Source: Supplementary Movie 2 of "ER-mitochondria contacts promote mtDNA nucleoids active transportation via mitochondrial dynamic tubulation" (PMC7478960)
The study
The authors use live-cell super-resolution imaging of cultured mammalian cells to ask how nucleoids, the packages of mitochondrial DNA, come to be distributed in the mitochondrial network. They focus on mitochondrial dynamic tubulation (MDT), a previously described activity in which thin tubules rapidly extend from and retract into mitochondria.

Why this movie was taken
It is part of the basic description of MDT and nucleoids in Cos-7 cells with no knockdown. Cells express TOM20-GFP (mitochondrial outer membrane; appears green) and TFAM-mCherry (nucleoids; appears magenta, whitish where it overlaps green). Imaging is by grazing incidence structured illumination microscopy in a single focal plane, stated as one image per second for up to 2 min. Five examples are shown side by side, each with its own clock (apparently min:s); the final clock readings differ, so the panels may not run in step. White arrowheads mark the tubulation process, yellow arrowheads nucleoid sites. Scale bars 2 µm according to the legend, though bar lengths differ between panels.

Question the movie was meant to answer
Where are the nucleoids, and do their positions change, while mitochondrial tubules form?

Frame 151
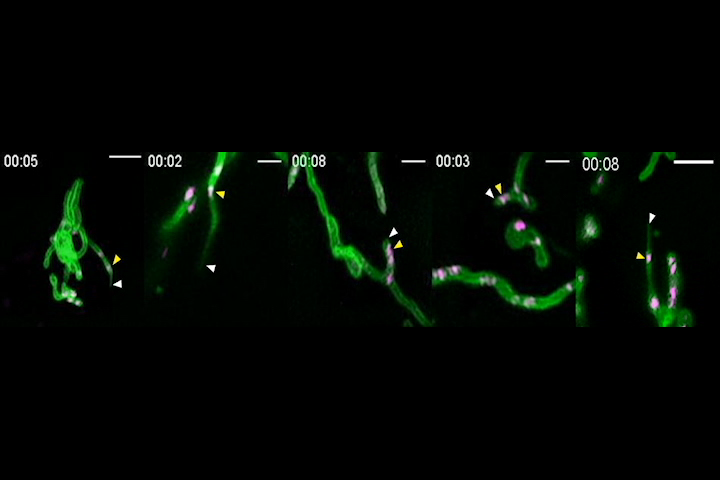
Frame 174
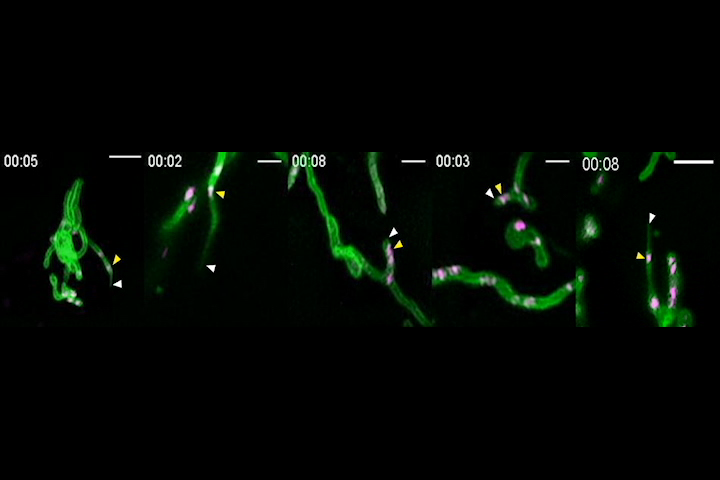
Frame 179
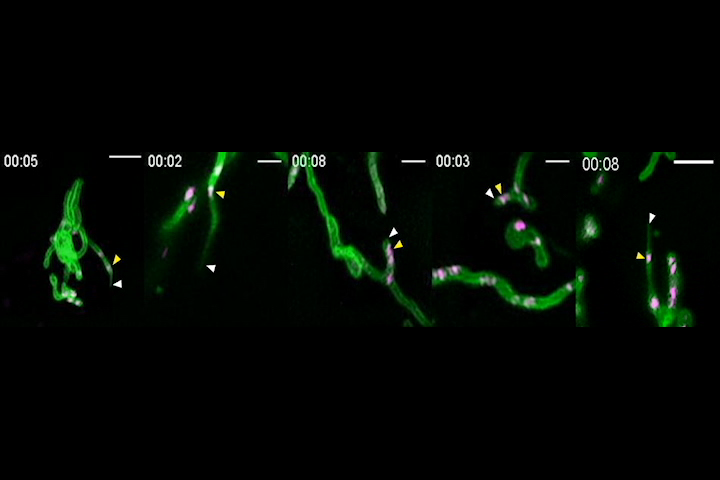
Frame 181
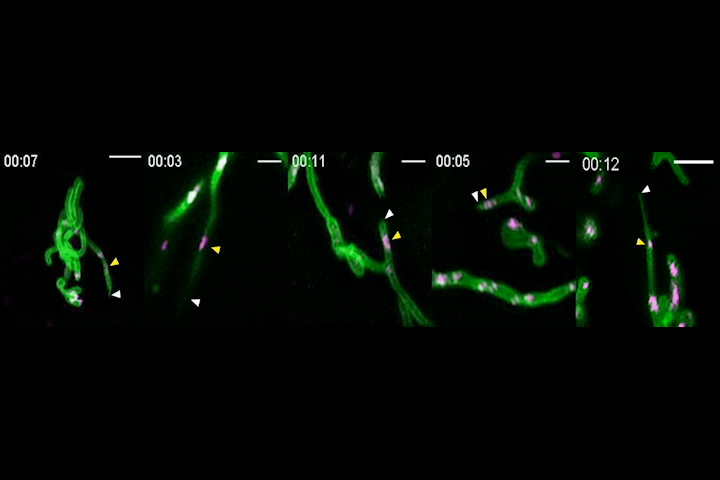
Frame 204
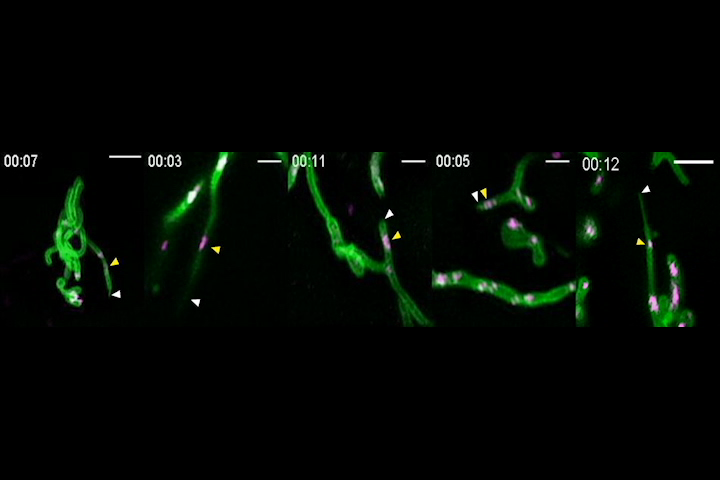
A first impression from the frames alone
A lagging nucleoid shoots into the tubule and then slows, with roughly 5, 3 and 2 µm steps in successive seconds. Seen: the nucleoid stays near the neck at 00:01-00:02 while the tip runs ahead. It (or another focus) then appears far out at 00:03, with shrinking steps to 00:05, as TOM20 strengthens behind it. Inference: a delay followed by decelerating catch-up resembles flow or elastic relaxation into a tube already pulled out, more than steady motor walking, since the first steps exceed usual kinesin speeds. Only three steps exist, and identity across the first jump is inferred.

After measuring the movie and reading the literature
DNA package lags, then follows a growing tubule
In one filmed event, a package of mitochondrial DNA lingers at the base of a growing mitochondrial tubule and then moves in at about 1.9, 1.3 and 1.0 micrometres per second; the authors already plot this event, and it is about 2.4 times slower than the first reader estimated because the scale bar in the movie does not fit its stated length.

In one Cos-7 example a thin mitochondrial tubule grows out while a TFAM-labelled nucleoid stays near its base, then the nucleoid moves far into the tubule. The first reader saw steps of about 5, 3 and 2 µm, judged them fast for a motor, and suggested flow or elastic relaxation.

The tests that would decide the mechanism (a matrix marker, sub-second imaging, a motor block) are missing for this event. What can be checked is the movement.

The movement is real: six separate images and steps of 9.8, 13.5, 52.4, 36.5 and 28.3 pixels. The last three are well above drift; the first two follow a blob that may contain more than one nucleoid. Across the big jump the neck empties and brightness continues, but a further focus is visible from 4 s, so identity is likely rather than proven.

The distances need correcting. Fig. 1f shows the same images, and its 2 µm bar equals about 56 movie pixels, not the movie's 23. Tubule width then falls in the paper's range. The steps become 0.35, 0.49, 1.88, 1.31 and 1.02 µm per second, which Fig. 1g already plots.

Flow is not supported, though not excluded. Its speed argument largely falls with the scale, and three steps cannot show exponential decay. The tubule was still lengthening at about 1.8 µm/s when the nucleoid jumped. TOM20 behind the nucleoid first fell and rose clearly only at 5 s. In favour of flow or whole-tube sliding, a second focus moves at nearly the nucleoid's speed over the last second (26 against 28 pixels).

I favour the authors' account in the peer review file: the tubule is pulled out first, and the nucleoid follows. Their widening step is not demonstrated by my measurement, which changes little during the jump and is near resolution. Slower lag and catch-up appears in 2 of the 4 other panels, not in panel 4. Movies 1, 3 and 5 show no similar burst by eye, but are weak controls.

One limited point remains. In both late images of this event, faint tubule continues past the white tip arrowhead to the panel edge, well above noise. The tip probably left the crop or focal plane, so this example is weak evidence that a nucleoid outruns the tip. This does not disprove active transport, and it concerns one event.

Overall: already in the source paper, with a scale error and an untested mechanism added by the reader.

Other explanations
1. Flow or elastic relaxation (about 20%). For: delay then slowing; A and the second focus move at nearly the same speed at 4-5 s (28.3 and 26.1 px), which plug flow or whole-tube sliding would give. Against: three steps cannot separate exponential from linear; the tip was still advancing at 2-3 s, so the tube was not finished; TOM20 behind A fell at 3-4 s, and as an outer-membrane marker does not report matrix flow. I withdraw the argument that the second focus accelerates while A slows, because its earlier positions are unreliable.
2. The nucleoid's own motor-linked movement (authors' main text; about 15%). For: the paper's Miro1-Mic60-KIF5B link. Against: for this event, outrunning the tip depends on white arrowheads short of the visible tubule at 4-5 s.
3. Identity swap with a focus from out of plane (about 10%). For: the number of visible foci is not conserved, and the distal tubule is dim and broad, so defocus is real. Against: neck empties at 3 s and A's brightness continues.
4. Drift or repeated frames: rejected for the three large steps. A clock error cannot be excluded, though Fig. 1f gives the same 0-5 s.

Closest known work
PMC7478960 (source paper, opened): same event, same lag and steps, plotted. Left as new: only the movie scale mismatch and the tubule visible beyond the tip arrowheads in 2 of 2 late images.
PMC13627768 (pearling review, passages opened): cites the source for long-range nucleoid movement through stretching; the returned passages give no kinetics of tubule entry.
PMC6143240 (passages opened): nucleoid tracking by SIM, mean 0.042 µm/s, few fast directional displacements; tubule entry not in the passages.
PMC10998583 (not opened; abstract opening): tensile force, thin mitochondrial tails and mtDNA redistribution; related mechanics only.
Wang et al. 2015 on tubulation was not found by the search.

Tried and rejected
The 2 µm reading of the 23 px movie bar: rejected by Fig. 1f and tubule width. Drift and repeated frames: rejected for the large steps. My own earlier claims that focus number is conserved and that the second focus accelerates: withdrawn, since the mask clipped the top of the panel. Decay fitting: not done, three steps are too few. Panel 2 tip arrow centroids in a check: discarded, one value (123 px/s) is a wrong object. Whole-panel TOM20 rises from about 220k to 272k, so brightening may be material entering focus or crop. Searches 30-37 found no separate report of flow-driven entry.

